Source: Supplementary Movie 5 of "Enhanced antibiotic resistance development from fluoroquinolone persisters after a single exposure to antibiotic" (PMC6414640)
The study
The authors treat stationary-phase Escherichia coli with the fluoroquinolone ofloxacin, which corrupts DNA topoisomerases such as gyrase, wash the drug away and film the cells recovering. Persisters are the rare, genetically sensitive cells that survive treatment and can found new populations. The authors ask how cells respond during recovery and which DNA damage response genes matter.

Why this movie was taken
It is the mutant counterpart of the wild-type recovery movies. The cells are MG1655 with recA deleted; RecA induces the SOS response after DNA damage and is essential for homologous recombination. They carry a plasmid with GFP under the recA promoter (green), used to report SOS induction and DNA damage. They had 5 h in 5 µg/mL ofloxacin, then recovered on LB agar with kanamycin to retain the plasmid. Single field, phase contrast (grey) overlaid with GFP. Images every 12 min; 35 frames, about 7 h if each frame is one time point. No clock or scale bar is visible in the frames seen.

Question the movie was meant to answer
Without recA, what happens to the length, division, GFP signal and survival of ofloxacin-treated cells during recovery?

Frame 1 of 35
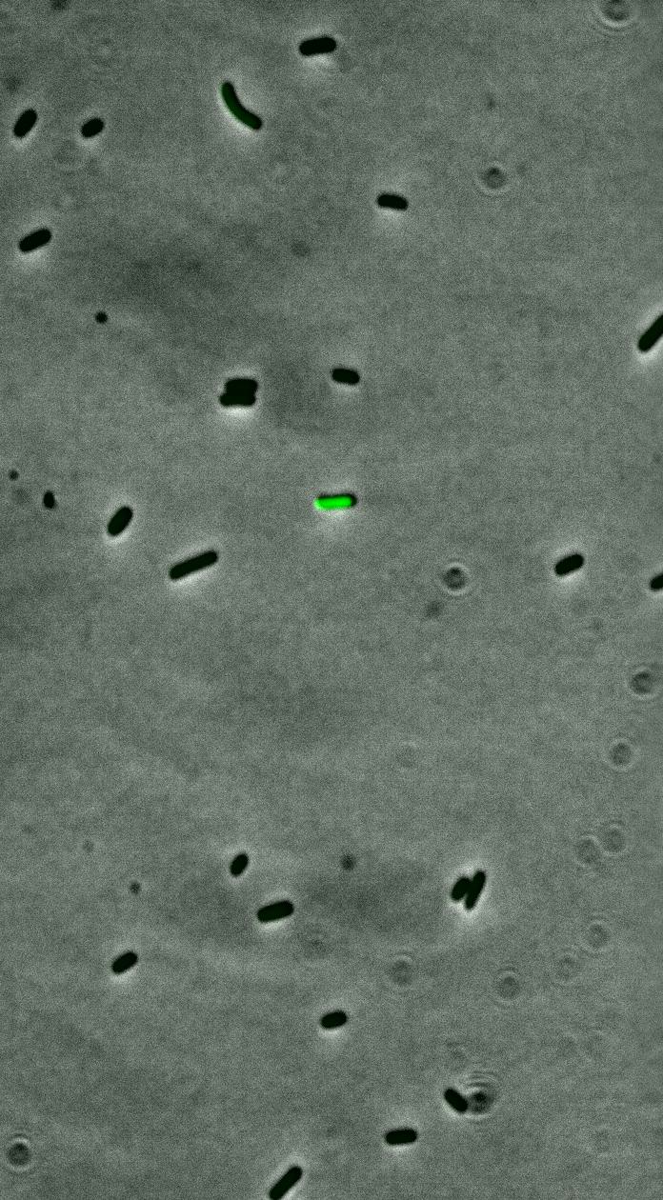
These are stationary-phase E. coli just released from five hours of ofloxacin onto fresh nutrients. The drug traps gyrase and topoisomerase IV on cut DNA, and those complexes can become double-strand breaks, especially once replication and transcription resume. Normally RecA coats the single-stranded DNA at processed breaks; the filament drives homologous repair and makes the LexA repressor cleave itself, switching on SOS genes, including recA and the division inhibitor sulA. These cells lack RecA, so they should neither repair breaks by recombination nor relieve LexA repression. The recA-promoter GFP therefore asks whether any induction occurs without RecA, while cell length and division show whether growth can restart.

The population still looks starved and undivided: most cells are short, separate, phase-dark rods, with a few pairs lying side by side and a few longer cells, one of them curved. Dense bodies show that the cells have not lysed, but not that they are viable. Most have almost no GFP, consistent with a repressed promoter. One normal-length rod is very bright; since LexA cleavage should be impossible, it probably carries GFP accumulated earlier, through unusual plasmid copy number or leaky expression, rather than a fresh SOS response. Its slight offset from the cell body is channel misalignment, not polar localisation.

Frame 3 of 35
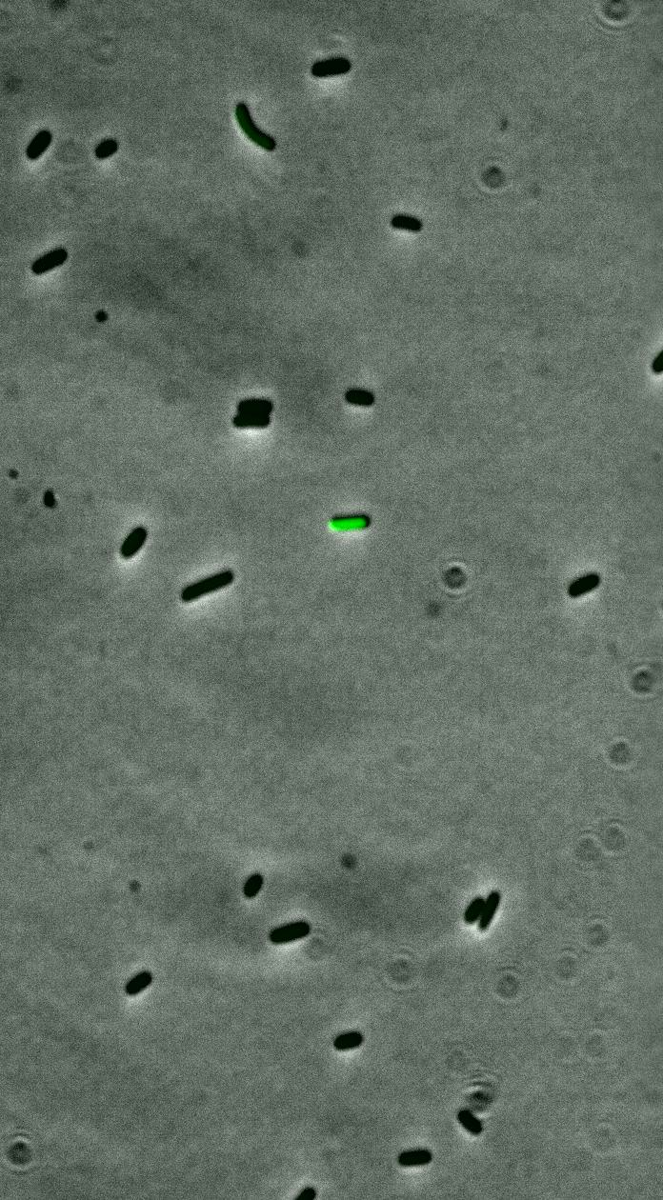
Over roughly the first 24 minutes most of these cells begin making wall, but slowly, as expected while ribosomes, metabolism and precursors are rebuilt after starvation. More than half of the rods lengthen by about 5–12%, including the long one near the GFP-bright cell, the side-by-side pair and the lower rods. The curved cell, the GFP-bright rod and the short rod below the curved cell do not lengthen at all, so the gain elsewhere is real. Untreated recA-deleted cells filmed the same way creep forward just as slowly at first, so this pace reflects lag rather than damage. No cell divides or lyses.

The recA reporter stays near background in most cells, as expected while LexA remains intact, though 24 minutes of lag is too early to exclude a later response. The one GFP-bright rod neither brightens nor elongates, which fits inherited GFP better than fresh induction. Chromosome damage may be present, but growth and replication have probably not yet exposed it.

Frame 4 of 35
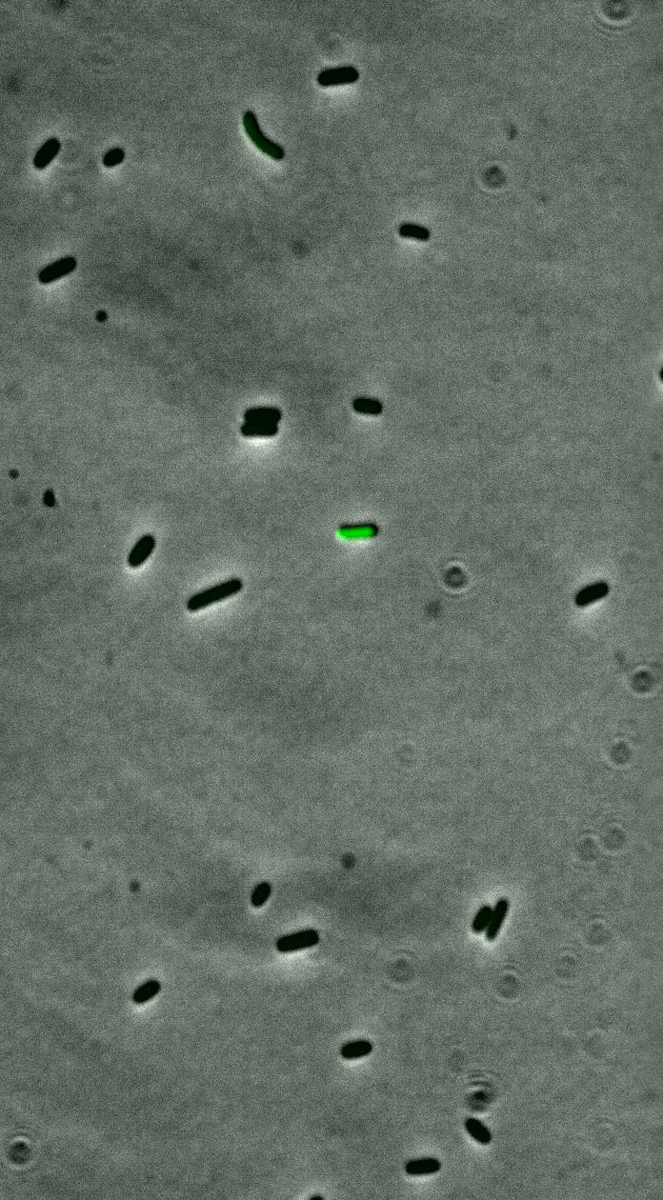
Slow wall synthesis continues in most of these cells. The long rod near the GFP-bright cell, the upper-left rods and the rod near the right edge each lengthen by roughly 5% in 12 minutes, repeating earlier gains; the rod to the upper left of the long rod gains about 3%. Untreated recA-deleted cells on the same medium are no faster at this stage and later reach about 15–20% per 12 minutes, so biosynthesis is probably only restarting. Elongation needs precursors and wall synthesis, not an intact chromosome, so it does not yet show that these cells can survive.

The side-by-side pair gains only about 3%, within error, the curved and GFP-bright cells do not grow, and no cell divides or lyses. The recA reporter shows no new induction. The bright rod fades by about a tenth and the curved cell keeps its weak GFP, which fits protein carried over from before recovery. Any damage has yet to show a visible effect.

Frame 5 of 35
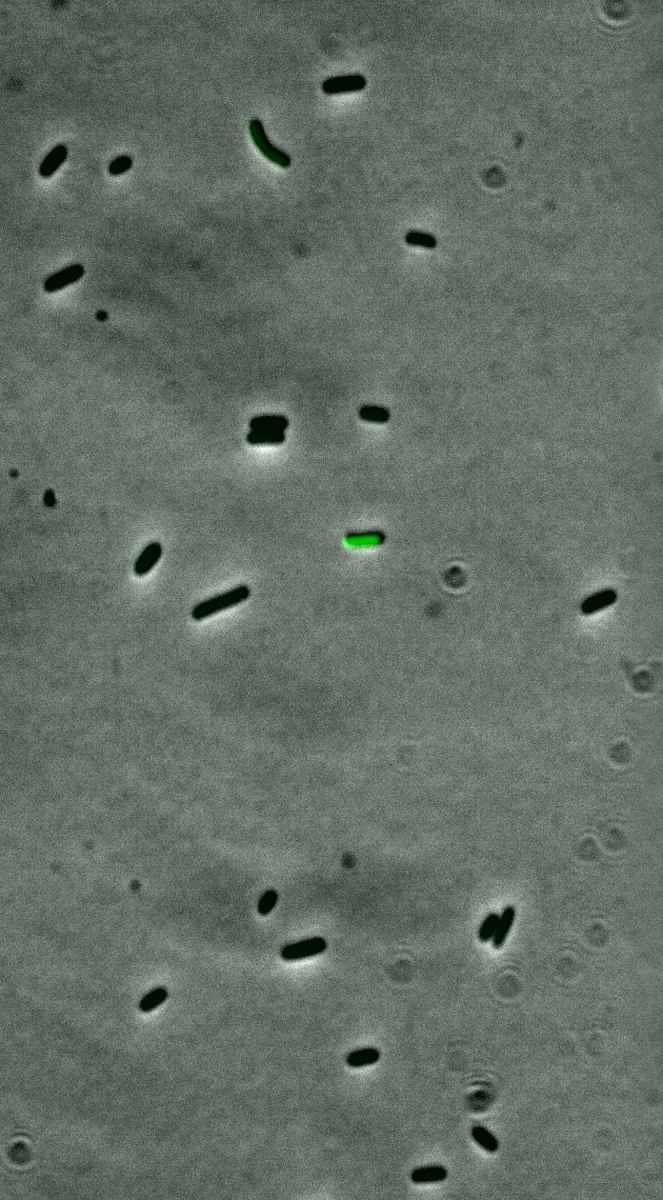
About 48 minutes into recovery, most cells keep making wall slowly while a few remain still. The long rod near the GFP-bright cell, the upper-left rods, the topmost rod and the filament-to-be near the right edge each gain roughly another 5–8%, and the rod above the long one about 3%. The side-by-side pair gains a few percent, near error. The curved cell, the GFP-bright rod and the short rod below the curved cell do not grow. This spread probably reflects how deeply each cell was starved or damaged; some untreated recA-deleted cells also stay inert, so damage is not required.

No growing cell shows a constriction, and none has lysed. Having gained so little length, they would not be expected to divide yet, so this is not evidence of a division block. The recA reporter shows no induction: the bright rod has lost about a fifth of its signal since the start without growing, probably by bleaching, which again favours inherited GFP.

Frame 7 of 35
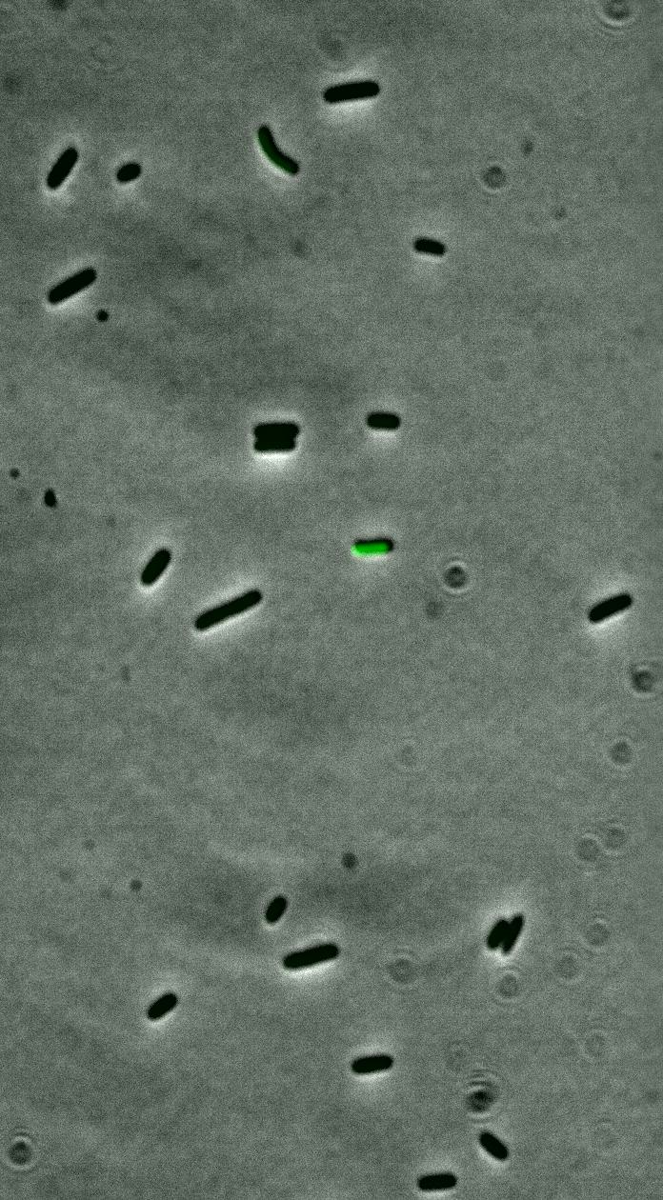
Most of these cells now make wall faster. The topmost rod and the rod above and left of the side-by-side pair lengthen by roughly a quarter in 24 minutes, the long rod by nearly a fifth and the pair by about 15%. Much of that gain comes in the second 12 minutes, as expected if ribosomes and precursors are being rebuilt. The rods that will become long now pull away from short rods, which gain only about 5–15%.

The cells lengthen with little change in width, so the elongation machinery works and ofloxacin has not stopped biosynthesis. Their chromosomes may still be broken. No constriction or lysis is visible, but it is too early to call this filamentation.

The GFP-bright rod, the curved cell and the short rod below it do not grow, perhaps from deeper dormancy or injury. Growing cells still show no recA-promoter induction, consistent with intact LexA, though they have only recently resumed growth.

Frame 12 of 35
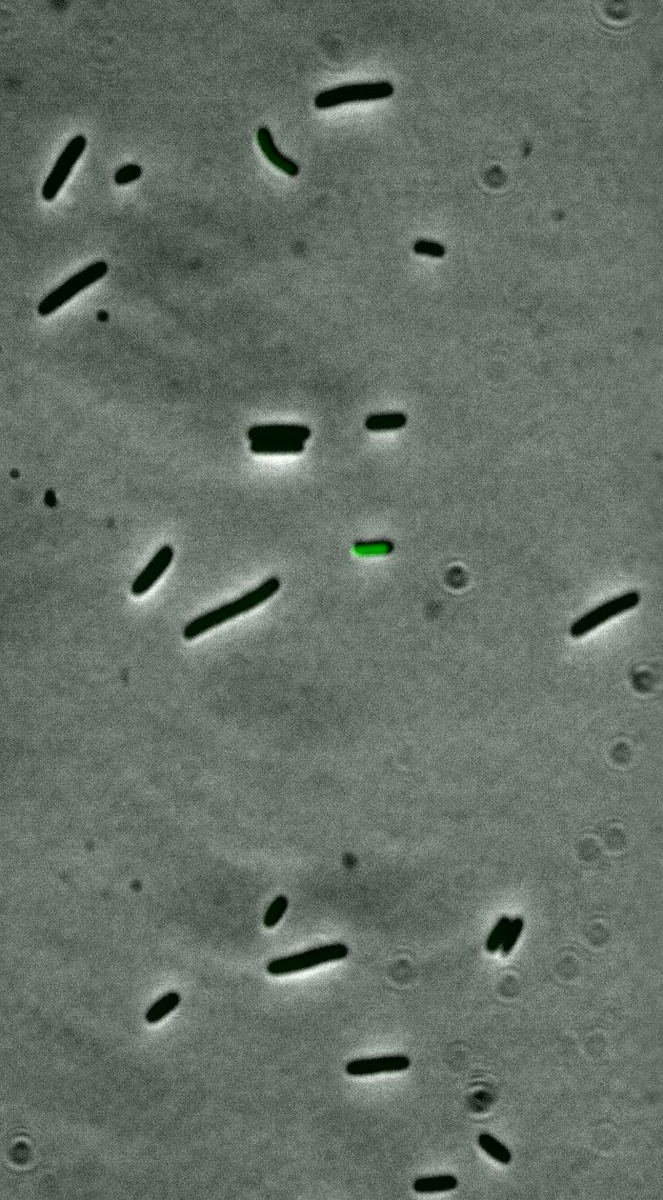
By about 132 minutes the growing RecA-less cells are making substantial mass without dividing. Over this hour the long rod, topmost rod and other active rods lengthen by roughly 40–60% with little change in width, while the side-by-side pair gains about a third. That is a steady 8% per 12 minutes; untreated recA-deleted cells reach about 15–20% by this stage. Persistent DNA damage is probably limiting biosynthesis, since loss of RecA alone does not slow cells this much.

The long rod has doubled since the start, yet no cell shows a clear constriction, whereas untreated recA-deleted cells begin separating at about 108 minutes. LexA should still repress sulA, so any division block probably comes from chromosomes that cannot replicate or separate. Stationary-phase cells also start short, so this is not yet proof of filamentation.

The curved cell, the GFP-bright rod and one short rod stay static; other short rods gain about 10–25%. None lyses. The recA reporter stays near background in most growing cells, but the long rod now carries a trace, while the inert bright rod keeps fading.

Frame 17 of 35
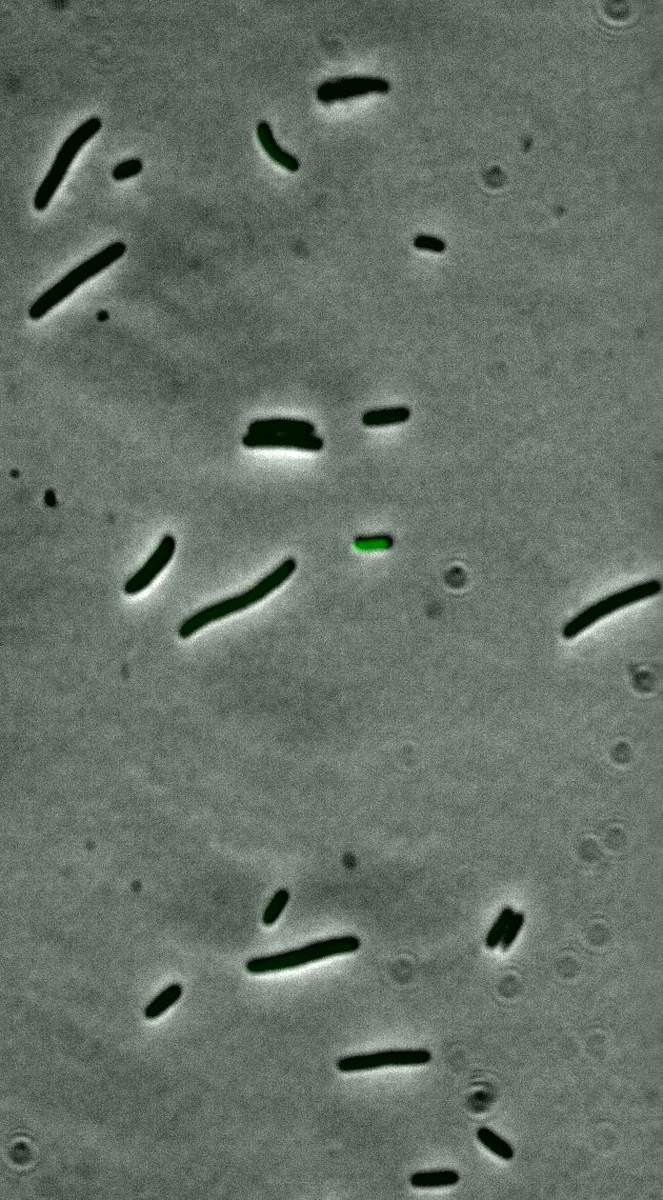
By about 192 minutes these RecA-less cells are splitting into two fates: continued undivided growth and structural failure. Most active rods lengthen by another 25–50% in the hour without septating. The long rod is about two and a half times its starting length, though its growth slows towards the end; filamentation is now a firmer reading. With sulA probably still repressed, broken or entangled chromosomes remain the likeliest block.

The topmost rod, until recently a good grower, stops elongating by about 168 minutes; it becomes slightly shorter, rough-edged and thicker toward one end, and stays that way. The upper cell of the side-by-side pair looks similarly uneven by the end, while its partner keeps extending. This suggests loss of envelope integrity, perhaps because damaged DNA can no longer supply transcripts for essential proteins. Both cells stay phase-dark, so complete lysis is not shown.

The recA reporter now rises weakly in the long rod and in the filament above the bottom one, while the topmost cell stays dark and the inert bright rod fades. RecA-driven SOS is impossible here, so basal promoter activity or extra plasmid copies are likelier. Resuming growth does not by itself mean survival.

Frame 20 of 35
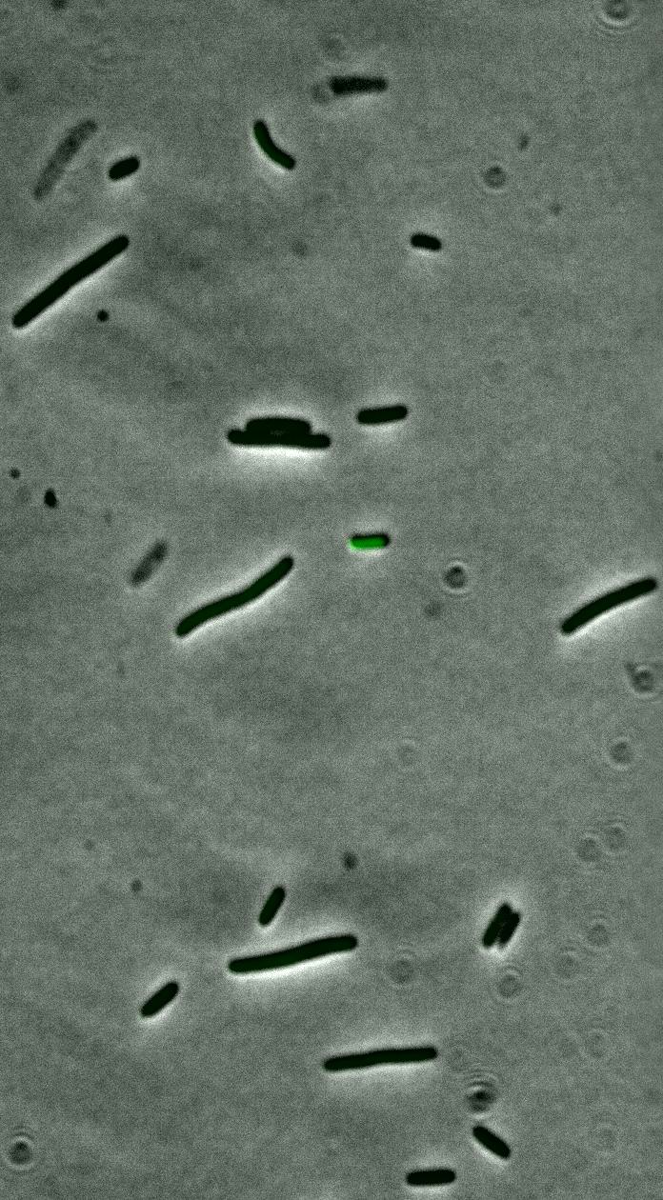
Several RecA-less cells are now dying outright, all of them cells that had been growing. The rod above and left of the long rod turns from dense to a pale, grainy ghost by about 204 minutes. The upper-left rod does the same between 216 and 228 minutes, having reached nearly four times its starting length. Each change fits within one 12-minute interval and shortens the cell by about a quarter, as expected if the envelope ruptures and turgor and cytoplasm are lost. The already deformed topmost rod fails more gradually, leaving faint material at one pole by 216 minutes before its body pales.

The upper-left rod died with no recA-promoter GFP and the other with only a trace, which vanished with its contents; strong induction is not needed. Unrepaired DNA, and perhaps its degradation, probably starves cells of essential transcripts, though kanamycin could also kill cells that lost the plasmid.

Four filaments, including the lower cell of the pair, still gain roughly 15–30% without dividing, but the long rod has stalled. The filament at the right edge grows until 216 minutes, then contracts by about a tenth by 228 while staying dense, an early loss of turgor. The static cells remain dense, so failure follows resumed growth.

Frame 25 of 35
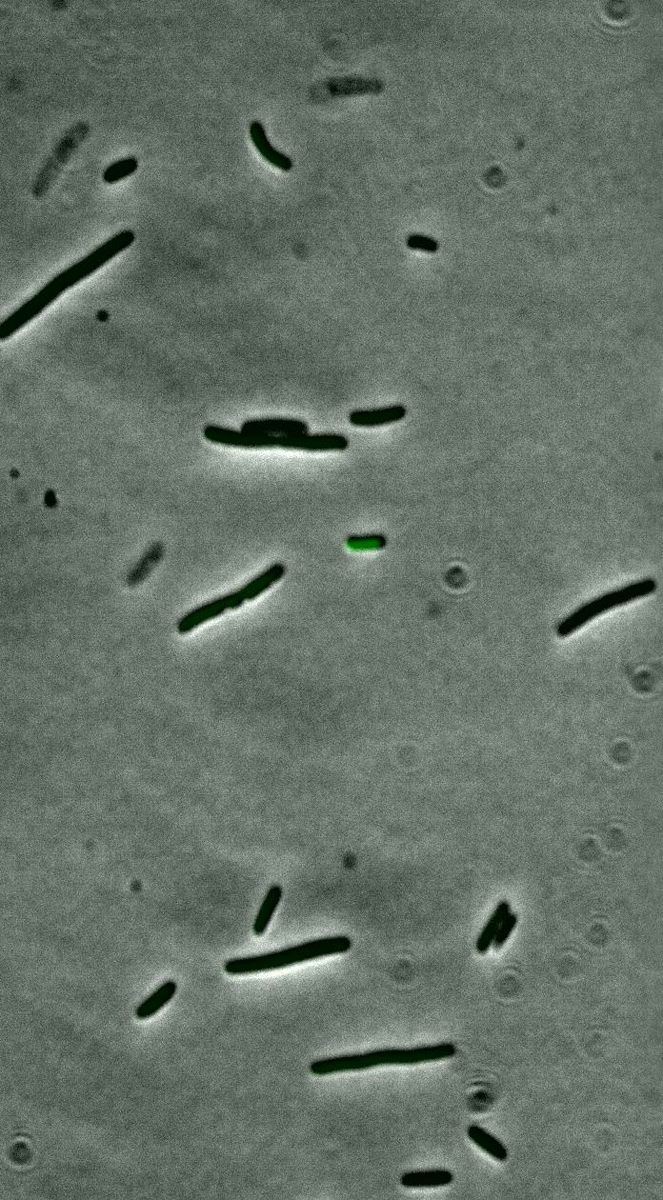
Between about 228 and 288 minutes the RecA-less filaments part ways, some still making wall and others losing turgor and then contents. The lower cell of the side-by-side pair lengthens by about 40% and the bottom filament by more than a quarter, neither constricting; the upper-left filament also grows before its end leaves view.

The long rod contracts by roughly a tenth by about 240 minutes and becomes notched along one side by 264. The filament above the bottom one shortens by about 12% by 264 minutes, then regains most of that length by 276. Wall cannot be removed and rebuilt that fast, so this is turgor loss with partial re-swelling. Both look brighter as they shrink, mostly because their contents are concentrated. As the second filament re-swells it loses half of its GFP, and the right-edge filament's trace also disappears, so a protein-sized breach has probably opened although both stay dense. The topmost rod finishes paling into a ghost.

The bottom filament instead gains recA-promoter GFP steadily while elongating. The short rod above the shrunken filament, which has been growing slowly throughout, gains about another fifth. The curved and GFP-bright cells remain static.

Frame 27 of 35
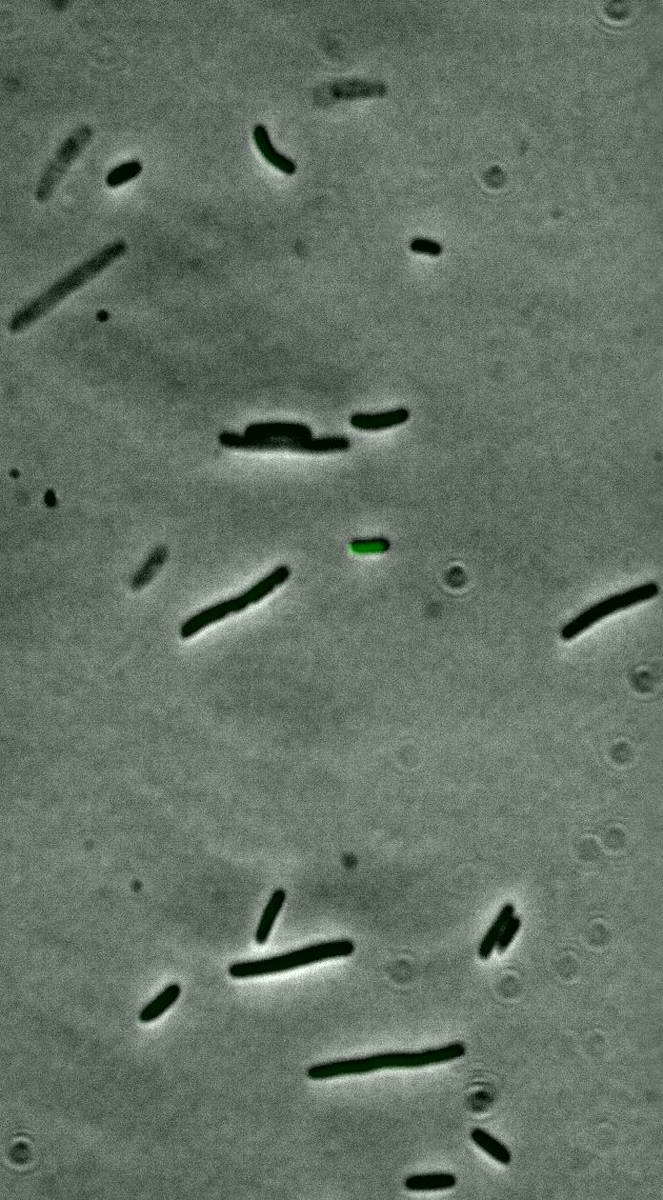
The RecA-less filaments that had grown most are now failing, so vigorous wall synthesis is not protecting them. The upper-left filament is still dense at about 300 minutes, but by 312 minutes it is a pale ghost shortened enough that both ends are in view, as expected if the envelope ruptured and turgor was lost within one interval. The lower cell of the side-by-side pair first extends by a few percent, then contracts abruptly by more than a tenth, pales along its middle and loses all of its faint GFP. Its ends remain dense, but losing a soluble protein in one step points to an open envelope.

Neither cell constricts, and their recA-reporter signal beforehand was only a trace. Unrepaired chromosomes probably leave growing cells unable to maintain their envelopes.

The long rod stays dense and hardly changes length, yet it loses more than half of its GFP in these 24 minutes, and the contracted filament above the bottom one also keeps losing GFP. The inert bright rod fades far less, so this is leakage rather than bleaching. The bottom filament still gains roughly 7% and brightens further; the slow-growing short rod above its stalled neighbour gains about 10%. The curved and GFP-bright cells remain static.

